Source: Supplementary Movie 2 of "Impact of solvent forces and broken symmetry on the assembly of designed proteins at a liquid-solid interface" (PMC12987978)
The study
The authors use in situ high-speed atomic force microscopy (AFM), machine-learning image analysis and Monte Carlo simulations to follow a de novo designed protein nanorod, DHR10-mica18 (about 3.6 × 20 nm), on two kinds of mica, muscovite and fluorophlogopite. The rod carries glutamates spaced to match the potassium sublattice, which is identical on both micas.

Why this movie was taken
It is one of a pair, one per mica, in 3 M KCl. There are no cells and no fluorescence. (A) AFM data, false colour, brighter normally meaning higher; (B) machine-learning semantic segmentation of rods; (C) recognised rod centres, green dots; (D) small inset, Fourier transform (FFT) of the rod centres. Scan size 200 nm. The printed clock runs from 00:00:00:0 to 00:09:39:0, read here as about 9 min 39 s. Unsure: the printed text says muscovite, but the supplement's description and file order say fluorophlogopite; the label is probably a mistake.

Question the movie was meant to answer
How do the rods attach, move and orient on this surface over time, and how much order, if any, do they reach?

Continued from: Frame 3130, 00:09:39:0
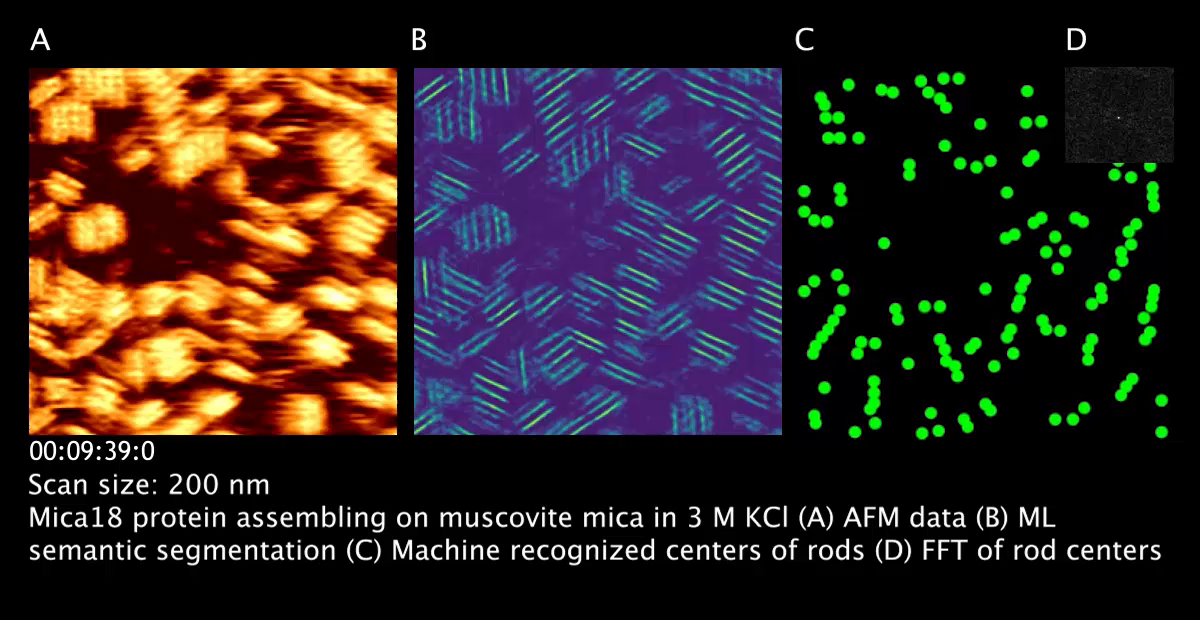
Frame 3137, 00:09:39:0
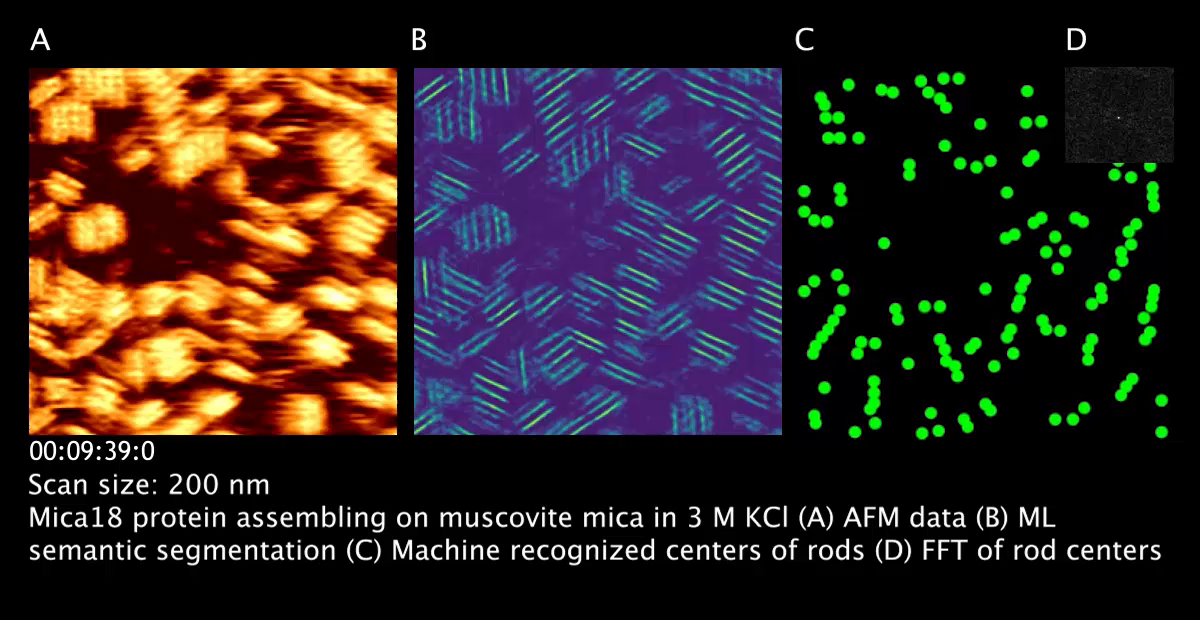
The rods show no change here: the clock still reads 9:39, and the height map, segmentation and recognised centres all match the previous view, so this is the last scan held on screen. The stillness does not mean the layer has stopped exchanging or reached a final arrangement. It also gives no second look at the longer tilted strip beside the gap, which still rests on one scan.

The record therefore ends with near-vertical and tilted stacks side by side, an open gap and short files of centres, while the FFT shows only its central spot. Side contacts probably hold rods within each stack, but nothing visible makes separate stacks agree on one direction. Whether longer exposure would bring wider order cannot be judged from this movie, and whether the mica type matters needs the paired movie.

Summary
DHR10-mica18 rods probably bind mica through potassium ions bridging their glutamates to the surface; lattice-matched carboxylates on designed proteins are known to direct assembly on mica [PMC10721895]. The surface offers three directions about 60° apart, as for other chains grown on mica [PMC6941415], and rods lying side by side probably hold one another there. At 0:00 the layer was already patchy and disordered. By 0:29–1:08 one bundle had become a ladder, while small bundles came and went within seconds. Covered area then stayed nearly constant, but one tilted direction rose from about 0.4 to half of the readable rod signal by 2:10 and stayed near 0.5–0.6. Turnover slowed to about 6:20, then quickened. At 3:26–3:31 a stack moved about 17 nm along its rods. Parallel files formed at lower right by 4:05, and a central ladder lengthened by 5:04 and came apart around 8:01. Flat scans at 3:33 and 8:14 were lost signal. The scanned area drifted by well over 100 nm in all, so stacks at the left and lower edges often entered by drift rather than by binding.

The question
The movie answers partly. Rods reach side-by-side stacking in three directions, with transient files of about 80 nm or more, but no shared lattice; the FFT shows at most a faint ring. The same display can reveal order: in the paired movie nearly all rods take one direction, in rows about 20 nm apart, with clear FFT peaks. Both movies print muscovite, so the label here is probably a carried-over mistake. The contrast fits a limit set by mica type, but it is one movie each, and the other starts nearly empty. Movement is partly shown by the sliding stack; the scans rarely separate binding from sliding, or rotation from replacement. Recognised centres miss rods and lag by about one scan, so they are poor counts.

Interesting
1. A near-vertical stack near the centre crossed almost one rod length in about 4 s, through intermediate positions, while its neighbours stayed put. Stacks may slide collectively along their rods, held together more firmly than to the mica. Moderately sure; rapid exchange or pushing by the tip could mimic it. Test with faster scans, lower force and a rotated scan direction.

2. The prevailing tilt held about half of the rods and up to four-fifths in the lower half, while the opposite tilt fell to about a fifth. The two lie almost symmetrically about the scan lines, so simple blurring along those lines should not favour one. The directions may not be quite equivalent, or one domain may have grown by chance. Low to moderate confidence. Test by rotating the crystal and comparing several areas.

3. Rod maps one minute apart resembled each other about twice as much near 6:00 as at the start (correlation 0.78 against 0.39), then less again. A bundle of three or four rods that bound in a bare gap at 6:28 was still there at 9:25, and a left-hand stack formed at 3:26 lasted over five minutes, while another bundle in the gap vanished within seconds at 7:18. Lifetime may depend steeply on neighbour number, though clearer imaging inflates the trend. Test by measuring lifetime against stack width and by mutating the rod flanks.

